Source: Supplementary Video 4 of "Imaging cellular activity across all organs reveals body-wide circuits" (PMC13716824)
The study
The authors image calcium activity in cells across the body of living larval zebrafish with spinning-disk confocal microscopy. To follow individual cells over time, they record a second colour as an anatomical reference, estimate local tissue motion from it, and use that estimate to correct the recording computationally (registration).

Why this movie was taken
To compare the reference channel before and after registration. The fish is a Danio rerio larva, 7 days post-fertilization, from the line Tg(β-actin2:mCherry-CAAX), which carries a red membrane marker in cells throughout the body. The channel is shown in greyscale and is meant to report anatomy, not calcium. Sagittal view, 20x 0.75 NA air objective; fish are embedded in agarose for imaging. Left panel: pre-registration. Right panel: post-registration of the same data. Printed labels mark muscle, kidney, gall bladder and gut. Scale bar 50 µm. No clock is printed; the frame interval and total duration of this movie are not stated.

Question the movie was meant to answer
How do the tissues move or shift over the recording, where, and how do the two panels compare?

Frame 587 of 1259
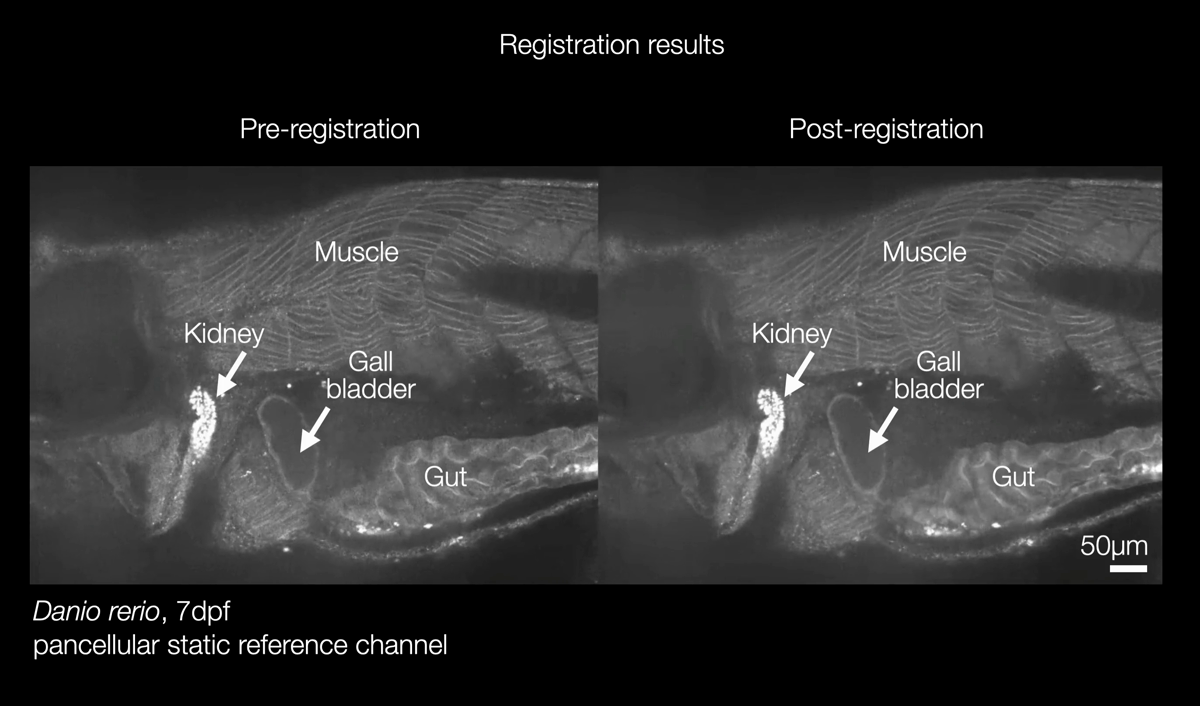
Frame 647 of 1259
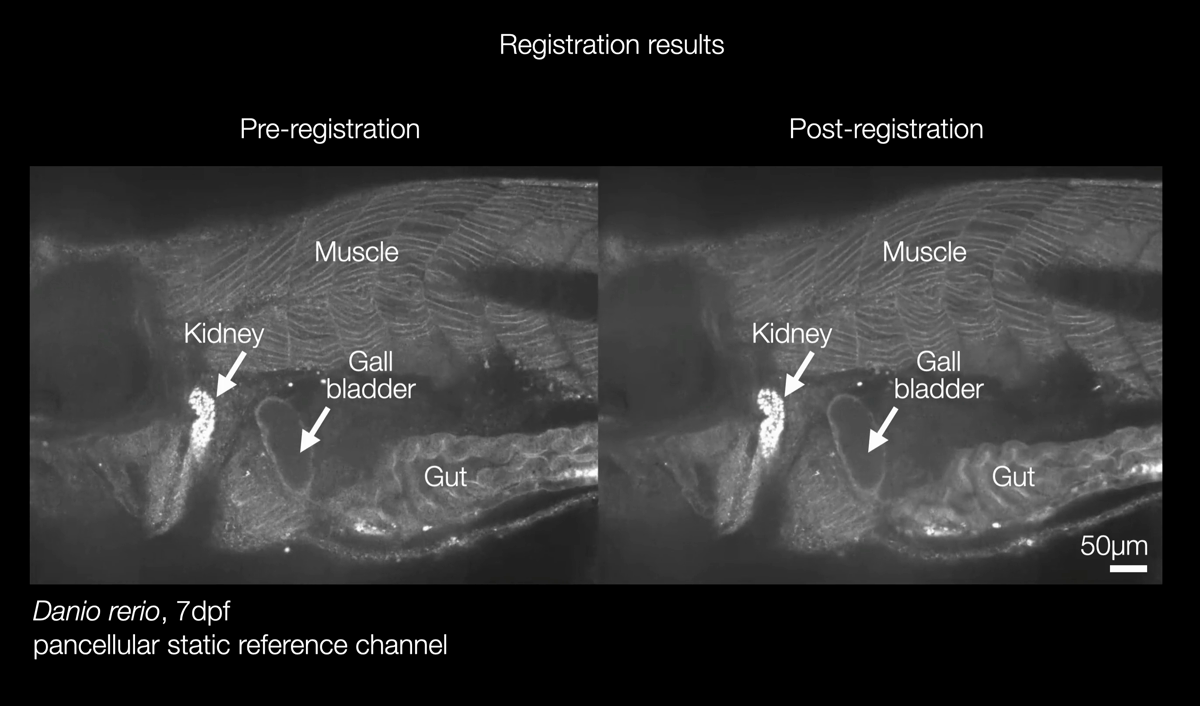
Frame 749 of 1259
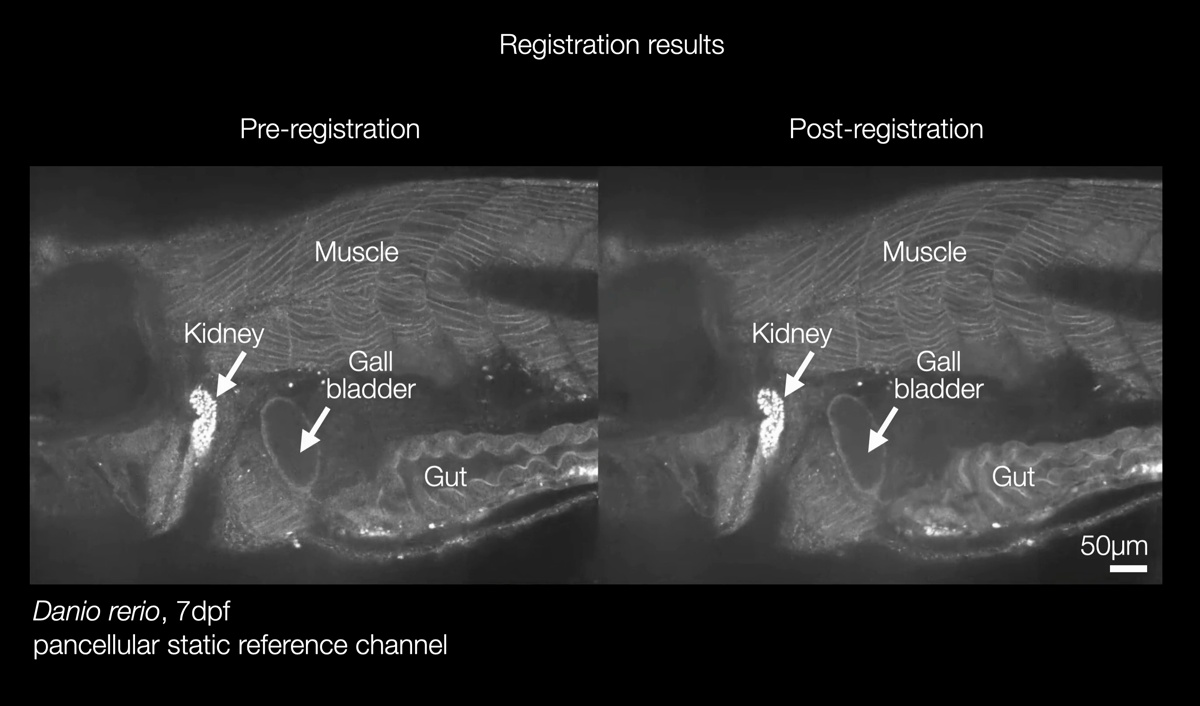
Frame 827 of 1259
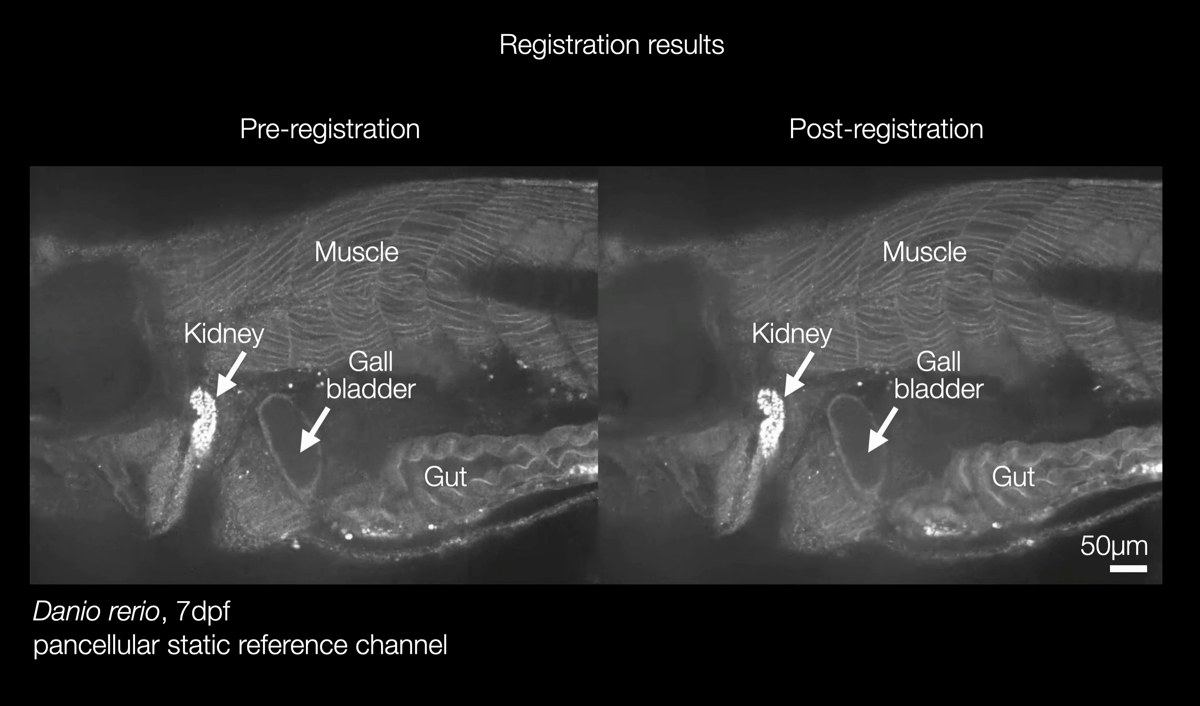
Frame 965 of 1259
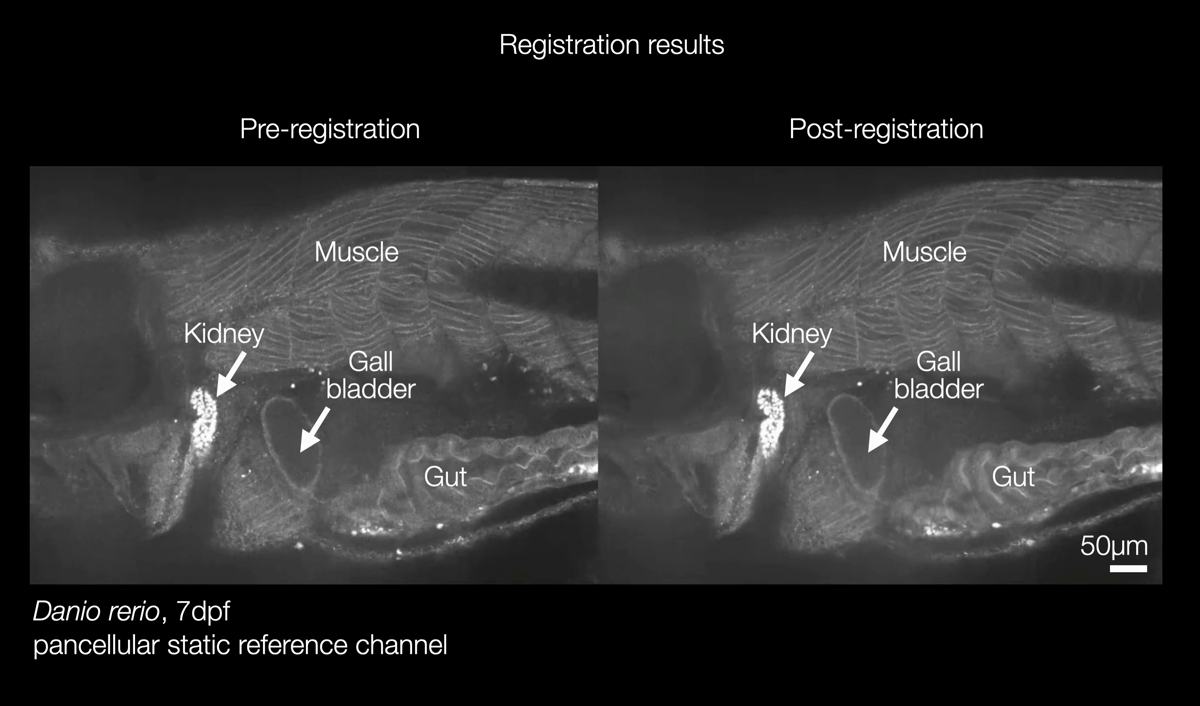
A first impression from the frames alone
Registration keeps the gut shut and omits moving bodies, so the reference is not truly static. Seen: when the raw gut is open (749, 1259), the corrected panel still shows the starting folds, and bodies travelling in the raw panel are largely missing from it. Muscle, kidney and gall bladder stay well aligned. Inference: tissue that opens a new surface, or cells that move independently, cannot be mapped one-to-one onto the starting image. If the same deformation is applied to calcium data, signals there could be assigned to the wrong cells. Temporal smoothing or use of other depth planes may also explain the missing features.

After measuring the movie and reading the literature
Motion correction closes the gut, erases newcomer spots
In one motion-corrected movie of a zebrafish larva, a gut that opens in the raw view still looks closed, and bright spots that arrive during the recording are almost all lost, while spots present from the start are kept.

What could not be tested comes first. The deformation fields, other depth planes and calcium channel are not available, and no other movie opened has a corrected panel (0 of 2). The cause is therefore inferred, and wrong calcium assignment is untested.

What is seen is solid for this one fish. The raw mid-gut opens twice: dark lumen fills 42% of a fixed box at steps 66-90 and 55% at the end, while the corrected panel stays at or below 1.5%. Tissues remain closer to their starting appearance after correction in all five regions, though liver falls to 0.81 and anterior gut to 0.90.

Bright spots that arrive where the start image had none are nearly lost. Only 4% of 341 spot-frames at 40 sites (2% of 571 at 60 sites with a looser rule) keep half their contrast, against 97-99% of 1433 spot-frames for spots already there. These are repeated measures; cells were not counted or identified. Six of the 11 most populated new sites lie in one dorsal patch.

Some start-frame spots seem to stay drawn at home after leaving. I probed eight: five show no such effect, one is clear and sustained, one flickers, and one may reflect tissue motion. In the clear case, home brightness does not follow nearby raw brightness and fades slowly, so a memory of earlier frames or another depth plane is possible. One non-pinned spot was partly kept at its true position for a while.

The lumen and the spots deserve different verdicts. My independent warp also closes most of the lumen (0.06-0.13 left), so closure is largely what correct alignment to a closed gut should give; it does not show misplaced wall cells. The same warp keeps 50-59% of new spots where the corrected panel keeps none of the matched ones, so plain 2D warping is not a full account. Stronger fitting, depth resampling or smoothing must add something. I put template-driven warping as the main cause at 0.6.

The paper anticipates part of this. It leaves moving immune cells out of motion estimation and discards poorly matching patches. Extended Data Fig. 2b reports gut errors of a few micrometres, up to about 10, in held-out sparse cells. That speaks against gross errors for those gut cells, without testing mucosal folds or wandering cells. Its panel a also shows that some late spots survive correction. Fig. 1g could not be viewed.

Loss of structures without a counterpart is known in registration (PMC8948150; PMC10437794). What remains is a counted example and a caution: do not read lumen opening or wandering cells from the corrected panel.

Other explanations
1. Temporal smoothing or memory of earlier frames. For: corrected fine texture falls over the first ~15 steps (muscle 3.96 to ~2.6, raw to ~3.4); lower frame-to-frame noise; the slow fade of the (348,240) ghost, 53 to 15; Methods use a 5-frame median template. Against: spots dwelling many steps are lost too, several early spots vanish with little delay, (339,321) flickers. Main cause 0.15; contributor 0.45.
2. Pixels drawn from another z plane by the 3D motion field. Untestable here. Contributor 0.35.
3. For the lumen only: closing it is the correct alignment of the wall. For: my own warp closes most of it; the paper's held-out gut errors are small. 0.6.
4. Tissue movement makes a spot's raw home dark and correction rightly restores it. Possible for (179,499) and partly for (339,321); unlikely for (348,240).
5. Compression. Corrected residuals step in ~20-step blocks, so fine noise is not usable; it would not remove only new bright spots. 0.03.
6. Panels out of time. Best lag 0 in 5 of 5 regions, but correlations are weak, 0.12-0.18. Under 0.03.
7. Display masking or inpainting of immune cells; not stated in Methods. 0.07.

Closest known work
Nearest: PMC8948150 (NCR-Net, passages opened). Same: registration with missing correspondences gives implausible deformations, and a registration-only network eliminated a structure visible in only one of two images. Differs: MRI and OCT, not live imaging. What is left as new is only a counted example in live whole-body fish imaging.
PMC13716824 (source, passages opened): same data and method; knows that immune cells disturb the motion field, does not report the effect on the corrected panel.
PMC10437794 (passages opened): sliding, sources and sinks break smooth registration; same principle as an opening lumen.
PMC8528277 (EMC2, passages opened): tracks single neurons through large deformation; an alternative method.
PMC6037484 (Galene, abstract only): intravital motion correction including peristalsis.

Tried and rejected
Lagged noise correlation for a running average: uninformative, lag-0 correlation 0.03-0.06, compression dominates. Survival against dwell time: loss was similar at all dwell times, but peaks mix with tissue motion, so replaced by the new/old test. First new/old test with an 11 px exclusion gave 3 matched new cases: corrected 0 of 3, TV-L1 2 of 3 above half contrast; all-step version 0 of 20; widened in a check. ILK warp tore the printed 'Gut' label and was dropped. The tracker for (203,199) appears to jump to a static body at step 36; before that its corrected spot partly follows the true position (27-49 at steps 6-18), which speaks against universal erasure or pinning. Mean lumen intensity was less sensitive than dark fraction.

